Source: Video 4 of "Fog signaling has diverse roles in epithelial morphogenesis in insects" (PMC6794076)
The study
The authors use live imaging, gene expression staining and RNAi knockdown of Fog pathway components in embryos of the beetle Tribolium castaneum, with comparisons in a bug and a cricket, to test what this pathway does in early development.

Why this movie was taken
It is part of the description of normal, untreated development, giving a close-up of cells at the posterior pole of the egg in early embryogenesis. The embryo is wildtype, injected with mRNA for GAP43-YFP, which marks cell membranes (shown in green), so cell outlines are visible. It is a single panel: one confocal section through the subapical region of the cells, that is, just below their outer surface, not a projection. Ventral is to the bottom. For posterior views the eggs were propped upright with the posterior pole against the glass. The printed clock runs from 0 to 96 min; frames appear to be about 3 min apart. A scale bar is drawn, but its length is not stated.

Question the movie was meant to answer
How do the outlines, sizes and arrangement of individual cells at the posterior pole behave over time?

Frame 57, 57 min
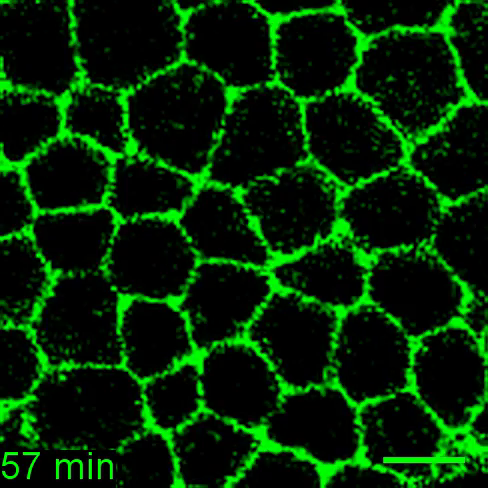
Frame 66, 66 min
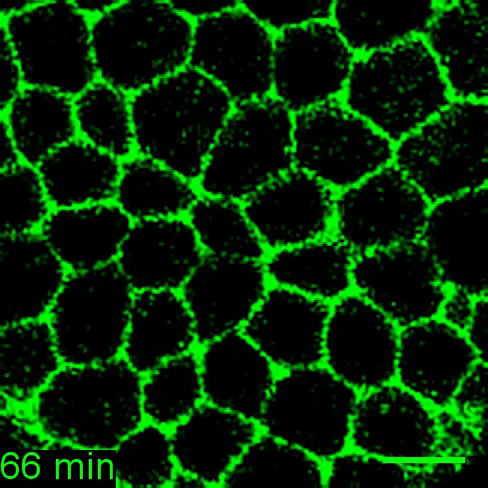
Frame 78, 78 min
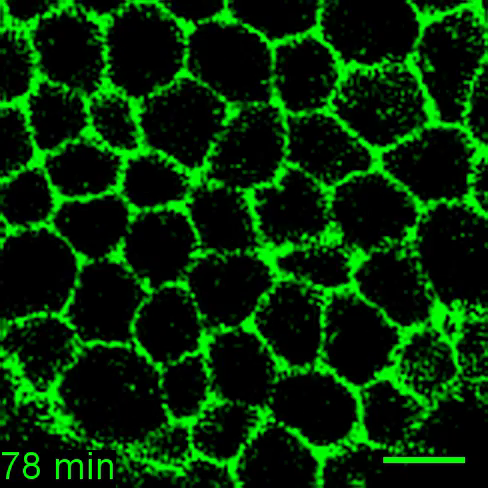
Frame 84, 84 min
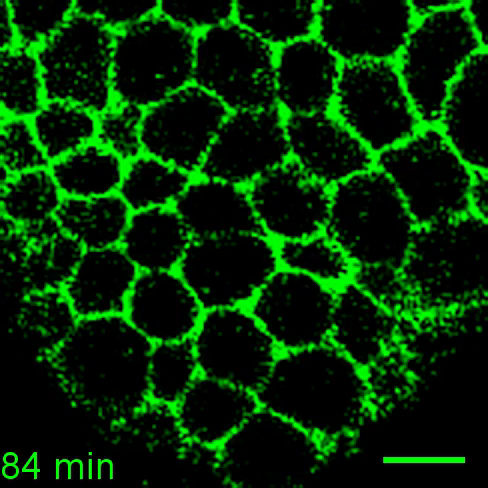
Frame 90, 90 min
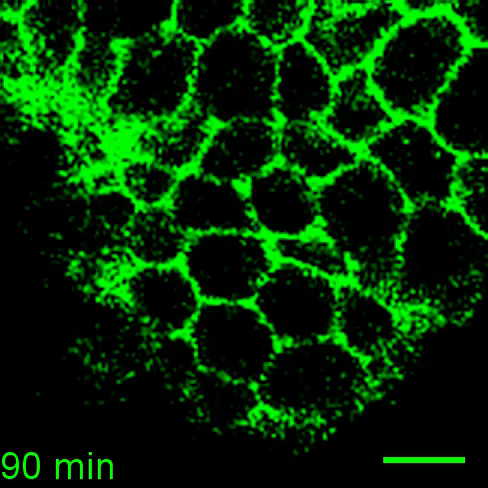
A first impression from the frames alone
One early-shrinking cell sits where the sheet first becomes membrane-dense and sinks. Seen: this cell is already the most reduced in its patch by 54-57 min, stays small, and repeatedly shows a speckled interior from about 69 to 84 min while its neighbours are clear. The membrane-dense zone at 87 min appears at about its position. Inference: its apex may lie lower than its neighbours about 20 min before the fold, as a pioneer dimple. It could instead be a cell that was small by chance.

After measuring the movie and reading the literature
Early-shrinking cell joins fold but probably didn't start it
In one beetle embryo, a cell that shrinks earlier than its immediate neighbours ends up where the forming fold becomes dense with membrane, but a wider view of the same embryo suggests the sheet starts sinking to one side of that cell, so it is probably one of many unevenly constricting cells and not the one that starts the fold.

What could decide the question is missing: no z-stack of single cells, no ablation, and no independent embryo. All that follows concerns one cell in one embryo.

Before the posterior end of the beetle embryo folds in, a patch of cells narrows its outer surfaces. The first reader noted a cell that shrank early, looked speckled, and lay where the membrane-dense zone appeared at 87 min, and proposed a pioneer dimple.

The cell is real. It falls to about half its early area by 57 min and a quarter by 84 min. It is the most reduced of six cells in its patch at 51-57 min, although cell 38 elsewhere shrinks as early. Its speckle is top of 24 cells at 81 min under every setting tried, and similarly small cells stay clear. The fainter speckle at 69-78 min depends on the threshold, and other cells were as speckled earlier without sinking. So a low surface is plausible 3-6 min before the dense zone, not shown for 20 min. Local membrane density does rank first of 24 cells here at 87 and 90 min, so that part of the observation holds.

The pioneer reading does poorly in context. Video 4 is a close-up of an embryo also shown in Video 5. In that wider view, lasting dimming, taken as sinking, begins at 81-87 min at 18 of 20 points left of the close-up, but at 0 of 20 points around the cell before 93 min. A fan of stretched cells runs from the left to this cell at 78-84 min. Within the close-up, the densest point at 87 min is at the left image edge.

Some measurements cut the other way. Membrane brightness rises most near this cell, not at the left, and the left rim varies in brightness even before folding. Dimming is a proxy for depth, so a start to the left is the better reading, not proven.

The likely account is ordinary: cells constrict unevenly and in pulses, as the paper states for this movie, and this one lay on the path of the fold's dorsal lip. The nearest opened work beyond the source is the fly ventral furrow, where some cells constrict first and form chains; isolated early constriction is known in the mouse streak. The figures opened do not show this cell. What is left as new is one early cell at one point of the lip. Whether it influences the fold is untested.

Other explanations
Not all mutually exclusive.
1) Founder cell or pioneer dimple: about 7%. For: early shrinkage, size-independent speckle at 81-84 min, density rank 1 of 24 at 87 and 90, strongest brightness gain near it. Against: dimming appears first on the left (18 of 20 points by 87 min versus 0 of 20 before 93); cell 38 shrank as early and was not in the dense zone (density 0.36 at 87, 0.16 at 90); area at 57 min predicts density weakly at 87 (rho -0.36, p 0.09) and not at 90 (rho -0.09) across 24 cells. Causation is untested.
2) Apex slightly low for about 20 min, without founding the fold: about 20%, compatible with the best explanation. For: speckle rank 1-3 of 24 at 69-78 at one threshold. Against: lost at a stricter threshold; matched or exceeded earlier by cells that did not sink.
3) Leaving the sheet (ingression, for example a germ cell): about 10%. The paper puts germ cells at the pit centre, leaving during early fold formation. No fate marker; the cell is not tracked after 84 min.
4) Optical effect of sheet tilt, display scaling or plane drift: about 30% for the 69-78 speckle; unlikely for the area loss, which is progressive for over 30 min.

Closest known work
Nearest: PMC6794076 (source, opened): same movie; pulsed constriction of a patch reported. Left as new: only that one cell constricts ahead of its neighbours and lies where the dense lip appears (1 cell, 1 embryo).
PMC8284804 (opened, passages): fly ventral furrow; time zero is the first persistently constricted cell, and constricted cells form chains before invagination. Same: uneven early constriction before folding. Differs: species, many cells, no founder cell in the passages read.
PMC10171865 (opened, passages): mouse streak; asynchronous pulsed constriction, 48% of ingressing cells isolated. Differs: cells leave the layer.
PMC6089598 (opened, opening passages only): fly salivary gland; constriction and wedging near a specified pit.
PMC6047830 (opened, passages): Tribolium folding and cell movement; no match for 'constrict', 'primitive pit' or 'posterior amniotic fold'.
PMC9187723 (abstract only): propagating fly furrow by buckling; a lead.

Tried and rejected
A first tracking script returned nothing, replaced in a check. Small size as cause of the speckle: not supported; cells 38 and 19 stay clear, and area and speckle are not correlated over 66-84 min (rho -0.12, p 0.11). Speckle thresholds and core depths varied: the 81 min signal survives, the 69-78 signal does not survive the strictest threshold. Early area as a predictor of the dense zone: weak at 57 min, absent at 90 min; area at 66 and 75 min does correlate with density at 87 (rho -0.41, p 0.045; rho -0.59, p 0.002), and relative area at 75 min also with density at 90 (rho -0.54, p 0.006), but this is late and may reflect the same tilting; several tests, uncorrected. A first single-row dimming measure was extended to five rows with an earlier-time control. Matching Video 4 to Video 3 failed (best 0.23). Repeated frames are only holds of three.

